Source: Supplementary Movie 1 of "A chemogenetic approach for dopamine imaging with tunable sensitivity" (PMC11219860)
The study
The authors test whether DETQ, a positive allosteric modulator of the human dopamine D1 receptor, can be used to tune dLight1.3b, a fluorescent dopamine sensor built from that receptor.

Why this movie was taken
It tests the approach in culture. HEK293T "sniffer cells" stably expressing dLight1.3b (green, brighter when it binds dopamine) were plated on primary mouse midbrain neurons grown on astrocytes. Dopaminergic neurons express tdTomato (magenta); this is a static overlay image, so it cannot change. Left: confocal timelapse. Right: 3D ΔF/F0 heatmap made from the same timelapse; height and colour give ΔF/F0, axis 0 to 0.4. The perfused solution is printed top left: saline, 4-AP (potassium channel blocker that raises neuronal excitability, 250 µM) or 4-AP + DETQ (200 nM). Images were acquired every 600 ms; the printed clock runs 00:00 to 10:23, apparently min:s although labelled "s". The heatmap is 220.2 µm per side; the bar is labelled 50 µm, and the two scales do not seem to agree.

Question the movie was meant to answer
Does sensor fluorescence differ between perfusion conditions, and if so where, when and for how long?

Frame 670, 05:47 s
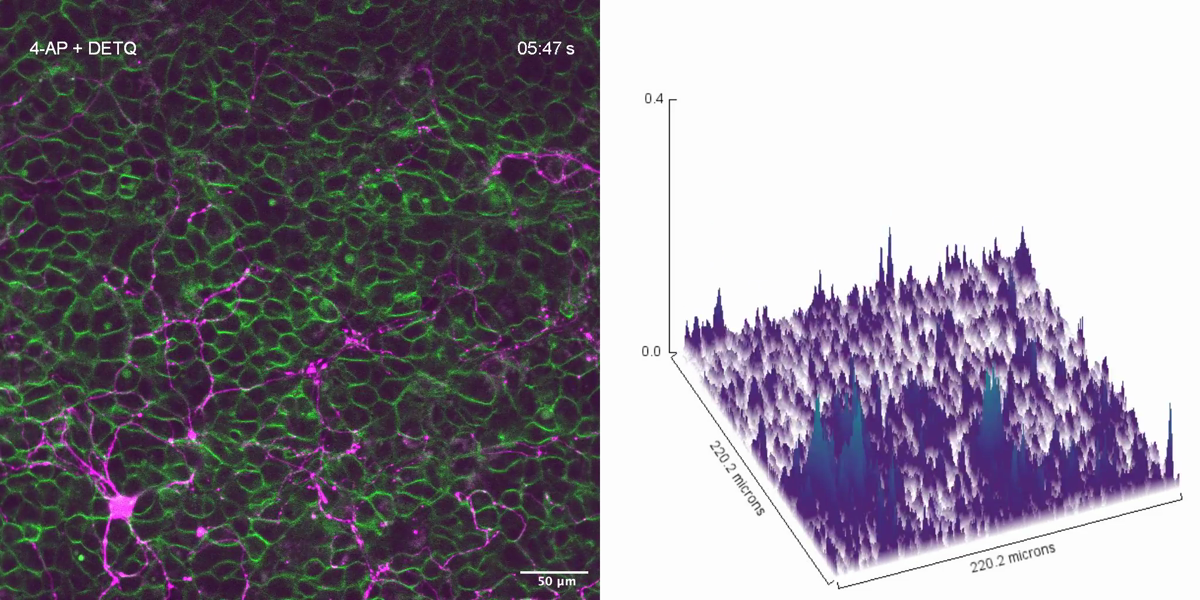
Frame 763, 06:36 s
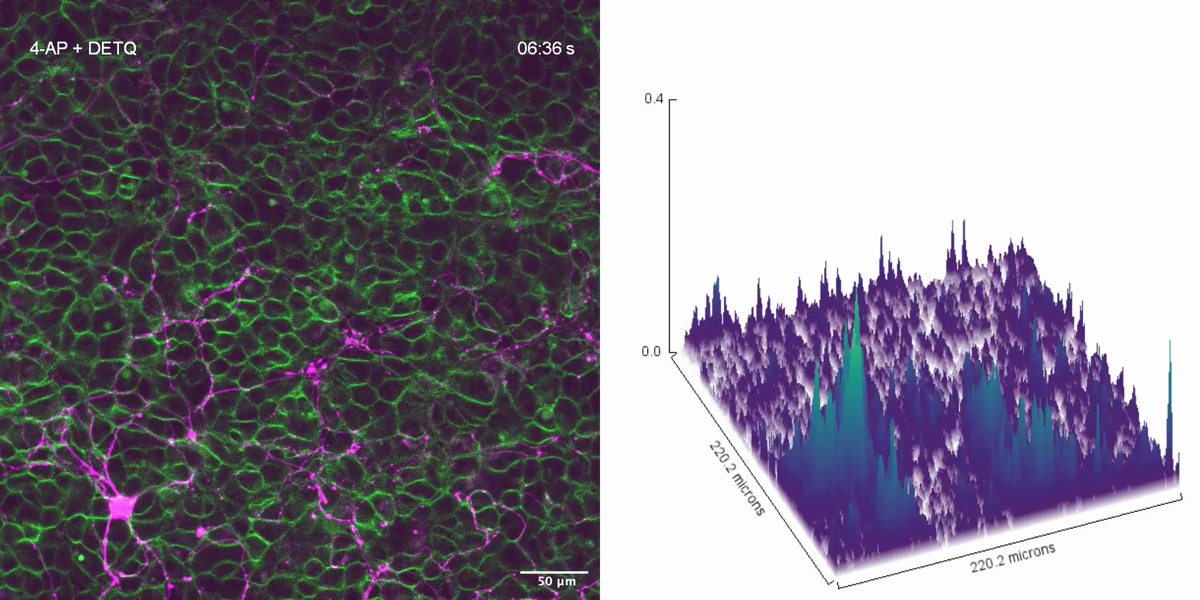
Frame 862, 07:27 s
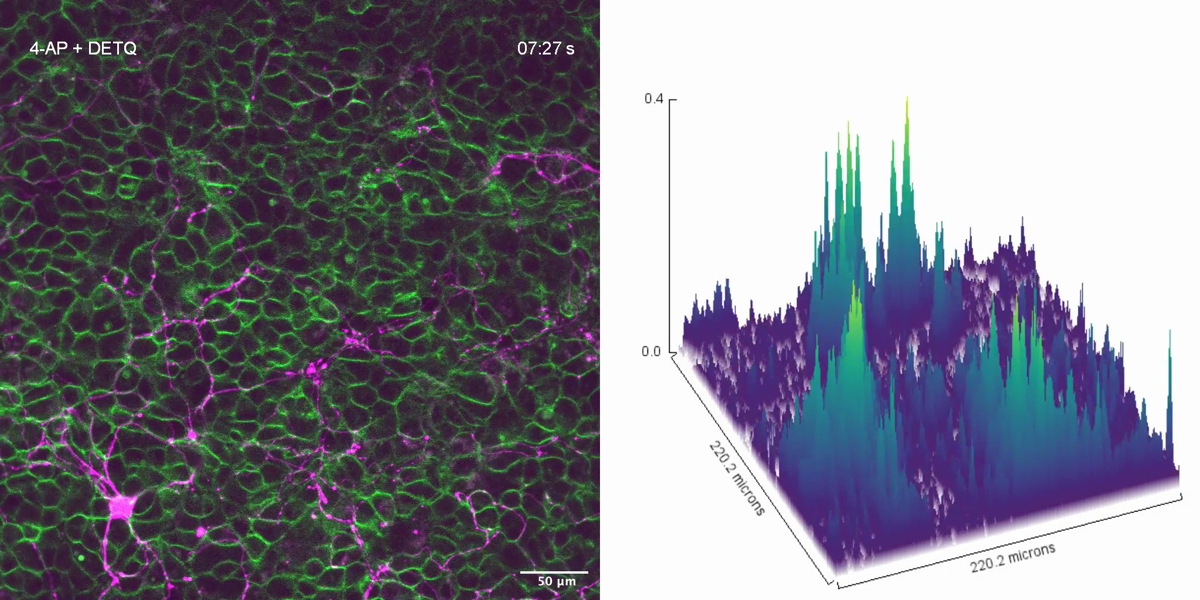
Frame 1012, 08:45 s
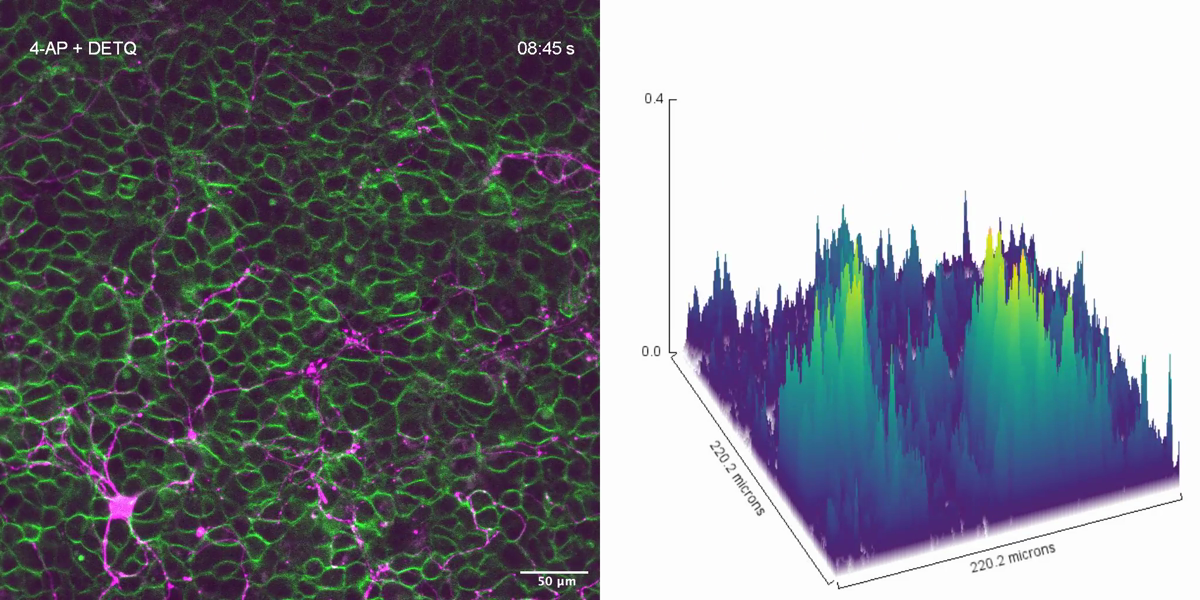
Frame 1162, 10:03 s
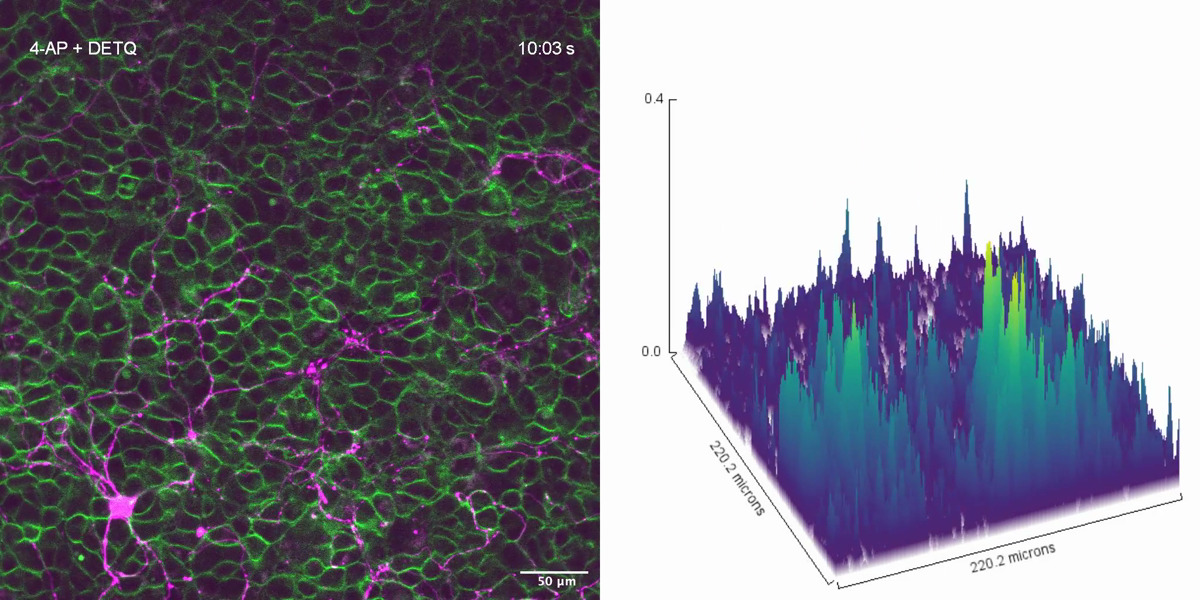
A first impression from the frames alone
A previously silent upper arbor fires four all-or-none volleys at rough half-minute intervals, then stops. The notes time volleys at 06:59, 07:27, 08:04 and 08:32, with gaps of about 28, 37 and 28 s, then none to 10:23. All groups start together, and the brightest reaches about 0.7 ΔF/F0, more than any site seen earlier. At 07:26 the area is low and at 07:27 it towers over the field. The central process instead pulses every few seconds and the near-neuron area stays raised. A slow burst cycle that starts late and stops while both drugs remain suggests a network or intrinsic burst mode of a neuron whose cell body may lie outside the field. This could be late 4-AP recruitment, or an unexpected action of DETQ or of local dopamine on excitability. Four events are too few to prove a rhythm.

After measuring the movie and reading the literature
Silent dopamine branch fires four times, then stops
In one culture, a patch of dopamine-releasing branches that had shown nothing for seven minutes lit up along its length four times, roughly half a minute apart, and then fell quiet; the paper's own figure already plots these four events.

What cannot be tested comes first. This is one field with four events and one drug sequence; no spikes or calcium were recorded and no blocker was applied. The cause of the events is therefore inferred.

Cells carrying a dopamine sensor lie over dopamine neurons. Late in the movie a branching patch about 100 µm wide, silent until then, jumps at 06:59, 07:27, 08:04 and 08:32. In all four events, 8 of 8 sampled sites rise in the same 1.56-s sample. Mean brightness rises 15-21%, about fifty times the sample noise, and nothing comparable is detected before or in the last 111 s. The reader's observation holds. 'All-or-none' is only partly right, because amplitude varies up to twofold at a site.

The simplest account, about 65% likely, is that spikes or a burst invade one dopaminergic arbor and release dopamine along its branches. Events near the visible neuron fall at other times. The central process pulses every 4.7 s; none of its five sub-sites aligns with the volleys beyond chance. However, two lower regions chosen after seeing the maps rise slightly more than expected (p about 0.04), so a weak common drive remains possible.

Did DETQ merely reveal existing volleys? Probably not. An eightfold gain would leave about 2% ΔF/F0 unboosted, whereas the largest 4-AP step is 0.7%; the brightest site agrees. Against this, the other seven sites are individually too noisy to test, and a one-second event could be missed by my sampling. Time in 4-AP and DETQ cannot be separated. The paper's controls show no DETQ effect on striatal neuron excitability or evoked release, but not in these neurons.

A slow cycle is unproven. Three intervals this regular arise by chance about 2% of the time, judged after the fact; an early stop has a chance of about 10%, and the whole field fades as the volleys end.

The events are not new. Fig. 2a boxes part of this region as ROI 10 and Fig. 2c plots the same silence, four peaks and quiet; Fig. 2b maps one volley, best matched to the first. The supplement pages read do not show this experiment. The nearest other paper opened, PMC9363124, reports TTX-sensitive synchronous release across cultured dopamine arbors. What remains is a small caution from one arbor: late recruitment, and not only better detection, may add events under DETQ.

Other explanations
1. Detection only: DETQ unmasks existing volleys. About 15%. For: the paper's general account; EC50 falls up to 8-fold; brief unboosted events could slip between my samples. Against: nothing above 0.0073 in 4-AP; bright spot bound; central pulse steps similar in 4-AP and DETQ (median 0.09 and 0.085, only steps above 0.03 counted); first 78-80 s of DETQ silent, although wash-in may be slow.

2. Shared network burst also reaching the central arbor. About 12%. For: lower patch and arc p 0.037 and 0.043, post hoc. Against: 0 of 5 central sub-sites significant, frame-exact (p 0.09-0.39) or within ±1 sample (p 0.15-0.58); that site pulses about every 4.7 s, so overlap is expected.

3. DETQ or boosted dopamine signalling alters excitability. About 7%. For: volleys only after DETQ. Against: no DETQ effect on D1-MSN excitability or evoked dopamine release in slices (Supplementary Figs 4-5 legends); not tested in these neurons.

4. Focus, splice or display artefact. About 1%. Against: present in the raw green panel, branch-shaped, smooth decay.

5. Intrinsic slow clock (a subtype of the main account): cannot tell. CV of 3 intervals 0.17; Poisson p 0.024, chosen post hoc; stopping early p 0.10. The stop also coincides with a field-wide fade.

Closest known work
Nearest: PMC11219860 (source, opened): the same four events, plotted as ROI 10. Left as new: only the arbor's extent, the 8-of-8 sub-site synchrony, and the bound against hidden pre-DETQ volleys.

Nearest other paper: PMC9363124 (opened): dopamine imaging over arbors of cultured midbrain dopamine neurons; synchronous evoked release is abolished by TTX, and activity in spontaneously spiking neurons by NBQX. Same: arbor-wide synchronous release in culture. Differs: nanosensor film, no 4-AP or DETQ, no half-minute volleys in passages read.

PMC9187629 (opened): sniffer cells on cultured dopaminergic neurons with field stimulation or KCl; spontaneous volleys not found in passages read.

PMC9896582 (opened): cultured midbrain neurons become bursting and synchronised with maturation; electrodes, no dopamine imaging.

PMC6752877, PMC12906913 (not opened, abstracts only): midbrain culture calcium networks; 4-AP bursts in human cortex.

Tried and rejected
- Central co-firing: not established, not fully excluded. Averaged maps hinted at a lower patch; none passed the four-onset criterion; 0 of 5 sub-sites significant at exact or ±1-sample timing; 2 of 2 post hoc regional averages gave p 0.037 and 0.043.
- Hidden weaker volleys: none in the arbor mean or template, nor at the bright spot; untestable at 7 of 8 single sub-sites.
- Global brightness or saturation: rejected as cause.
- True rhythm: undecidable with three intervals.
- Template 'post' window: SD inflated by the last decay; sample differences used instead.
- My earlier match of Fig. 2b to the third volley: withdrawn.

